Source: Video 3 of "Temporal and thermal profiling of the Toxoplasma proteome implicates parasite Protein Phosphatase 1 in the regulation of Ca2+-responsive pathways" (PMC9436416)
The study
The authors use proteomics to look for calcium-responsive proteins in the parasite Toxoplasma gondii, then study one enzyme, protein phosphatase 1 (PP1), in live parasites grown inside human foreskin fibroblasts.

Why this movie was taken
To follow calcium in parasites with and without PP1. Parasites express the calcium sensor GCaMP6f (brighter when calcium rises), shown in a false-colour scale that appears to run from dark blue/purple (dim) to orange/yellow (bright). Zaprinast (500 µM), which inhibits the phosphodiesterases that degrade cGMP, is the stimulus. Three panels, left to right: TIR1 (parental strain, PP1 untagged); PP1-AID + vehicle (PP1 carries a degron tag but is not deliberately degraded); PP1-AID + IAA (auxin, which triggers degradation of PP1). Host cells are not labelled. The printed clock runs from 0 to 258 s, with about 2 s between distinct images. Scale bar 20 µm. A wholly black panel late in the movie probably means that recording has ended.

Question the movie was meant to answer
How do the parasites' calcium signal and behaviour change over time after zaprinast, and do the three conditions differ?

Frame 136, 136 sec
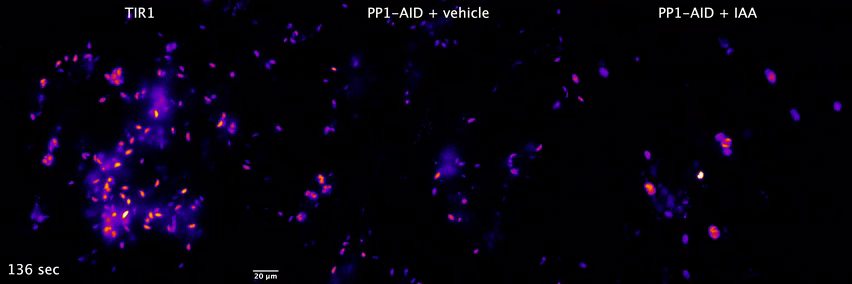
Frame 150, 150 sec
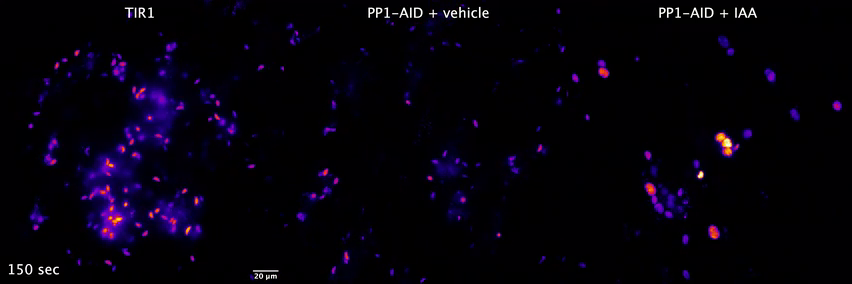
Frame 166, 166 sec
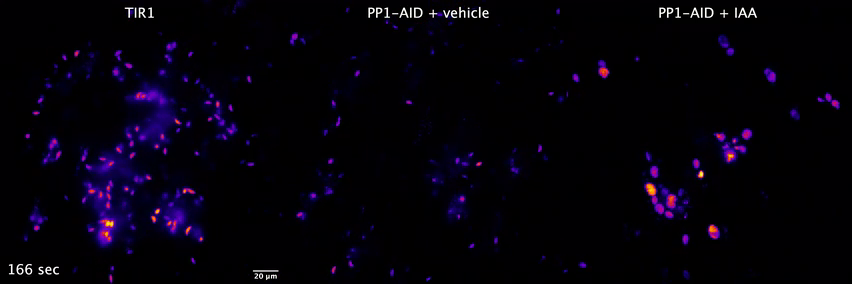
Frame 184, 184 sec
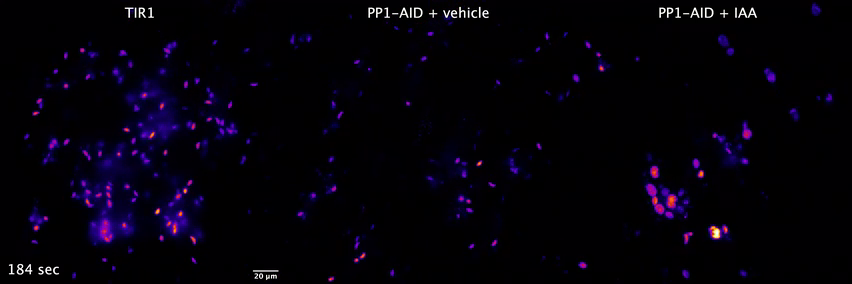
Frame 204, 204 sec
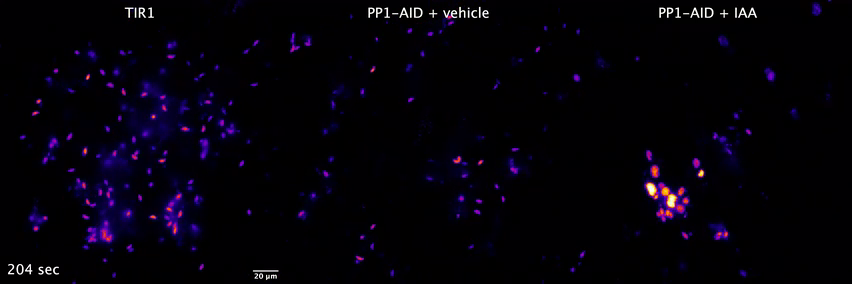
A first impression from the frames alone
A parasite escapes before its vacuole's large calcium surge, so the surge can follow rupture. Frames and notes show: this vacuole stayed compact with raised calcium from about 116 s. A dim parasite appears outside at about 170-172 s, and only then do the remaining parasites jump to the top of the scale (174-176 s) and divide into separate cells by 184 s. This order opposes a simple 'surge triggers exit' model. Inference: the opening may admit external calcium that makes exit of the sisters self-reinforcing. It is one clear case, at 2 s resolution.

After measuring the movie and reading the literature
Calcium jumps in parasites left behind after escape
In one cluster of Toxoplasma parasites lacking PP1, a dim parasite pushes out first and its siblings' calcium signal then more than doubles within four seconds; 6 of 14 clusters viewed closely in the movie show this order (two only through a neighbouring cluster), and at least five empty without any such jump.

The first reader's order of events is real in the vacuole named, but it is one pattern among several. In the PP1-depleted panel that vacuole raised its calcium signal about fivefold at 106-116 s and stayed compact for nearly a minute. At 172 s a dim parasite protrudes from its edge, visibly joined to it, and the body is no brighter than before (mean 70 to 68). Two seconds later escapee and sisters both brighten. Summed light rises 119% in 4 s, against a largest earlier 4 s change of 12%, while other regions of the panel stay quiet. Redistribution of light, a flash or a focus step therefore do not explain it.

I viewed 14 sites in this movie, not blind. Six show exit first and surge next: four in the vacuole itself (target, V450, V487 and, weakly, V346) and two only after a neighbouring vacuole was disturbed (T75, V371). Eight do not: five empty without a surge, one brightens as it changes shape, one surges with or before visible exit, and one is ambiguous. In the PP1-depleted panel it is one of five, so PP1 loss is not the cause. A single automated rule put 6 of 55 events in the exit-first class, with 29 showing no surge; viewing showed many of its exits are false, so I use it only to say that the order is a minority. In the A23187 movie no real case was found: 0 of 4 by hand, and the rule's 2 of 45 were false.

Cause is untested. The best reading, at about even odds, is that the first exit opens the vacuole or host cell to a 2 mM calcium, low-potassium bath, adding a second rise in primed parasites. The main rival is a second internal release that coincides with motility, the quickest parasite leaving just ahead. Two-second flat images without a leak marker, a host calcium sensor or a calcium-free bath cannot separate them. The claim that this opposes calcium-triggered exit goes too far, because the first rise came long before exit.

The paper plots calcium before egress, time to maximum and time to egress, not this order. The nearest paper I opened saw a second zaprinast peak, but before vacuole permeabilization (PMC4850295). Permeabilization with calcium is known to trigger egress (PMC8216714). What remains new is only the exit-first order in some vacuoles, and Vella 2021 and Borges-Pereira 2015, which I could not read, may already contain it. It is a modest lead.

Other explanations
1) Common cause (about 0.35): a second store release or calcium-activated entry timed with motility onset, the fastest parasite leaving just before its sisters peak. For: I725 and I604, and a published second zaprinast peak before vacuole permeabilization (PMC4850295). Against: body signal flat at 172 s, then sisters and escapee rise together. 2) Leak or exit unseen because it is out of plane or between images: cannot be excluded; it would leave the order of breach and surge unknown. 3) Focus, rounding or overlap artefact (about 0.05): summed light doubles and other regions are quiet. 4) Outside parasite from elsewhere (about 0.05): it is joined to the vacuole when first seen. A faint object at (726,230) was present from the start, so the second bright object at 178-182 s may be that object. 5) Effect of PP1 loss: not supported; most examples are in the vehicle panel.

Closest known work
Nearest opened: PMC4850295: GCaMP5 plus secreted DsRed, zaprinast; a first calcium peak, a second less intense peak, then vacuole permeabilization and egress; external calcium magnifies the response. Same: stimulus and two-step calcium. Differs, and what is left as new: here the larger rise follows a sister's exit, in some vacuoles only. PMC8216714 (opened): saponin permeabilization of the host in 1.8 mM calcium triggers egress; the breach is chemical. PMC12611264 (opened): saponin lets extracellular calcium into the parasite; cites Vella 2021 for entry in intracellular parasites. PMC4223073 (opened): PLP1-dependent permeabilization; cites Moudy 2001, potassium loss on host breakdown triggers egress. PMC9624417 (opened): feedback inside the parasite. PMC6152992 (opened): background. Vella 2021, Borges-Pereira 2015 and Moudy 2001 were not read; any could already show this.

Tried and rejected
Colour-map inversion (inferno, Fire): poor fit. Panel-wide flash or focus shift, and redistribution of light: rejected. PP1-specific effect: rejected. Automated scan with one rule for all vacuoles: found the target but is unreliable. It fired on first-rise halos in place of exits, filed V450's group as 'with' and fired early on V487. Of its 8 exit-first events, viewing left 2 exits from the vacuole itself (target, V346), 1 adjacent (V371), 1 ambiguous (V357) and 4 false (T71, T180, both Video 4). I837, first counted as a no-surge exit, is withdrawn: its outside parasite first appears detached. No base-rate test at random times was run. The 14 sites were chosen by eye or by the scan, not blind, so 6 of 14 is not a frequency.

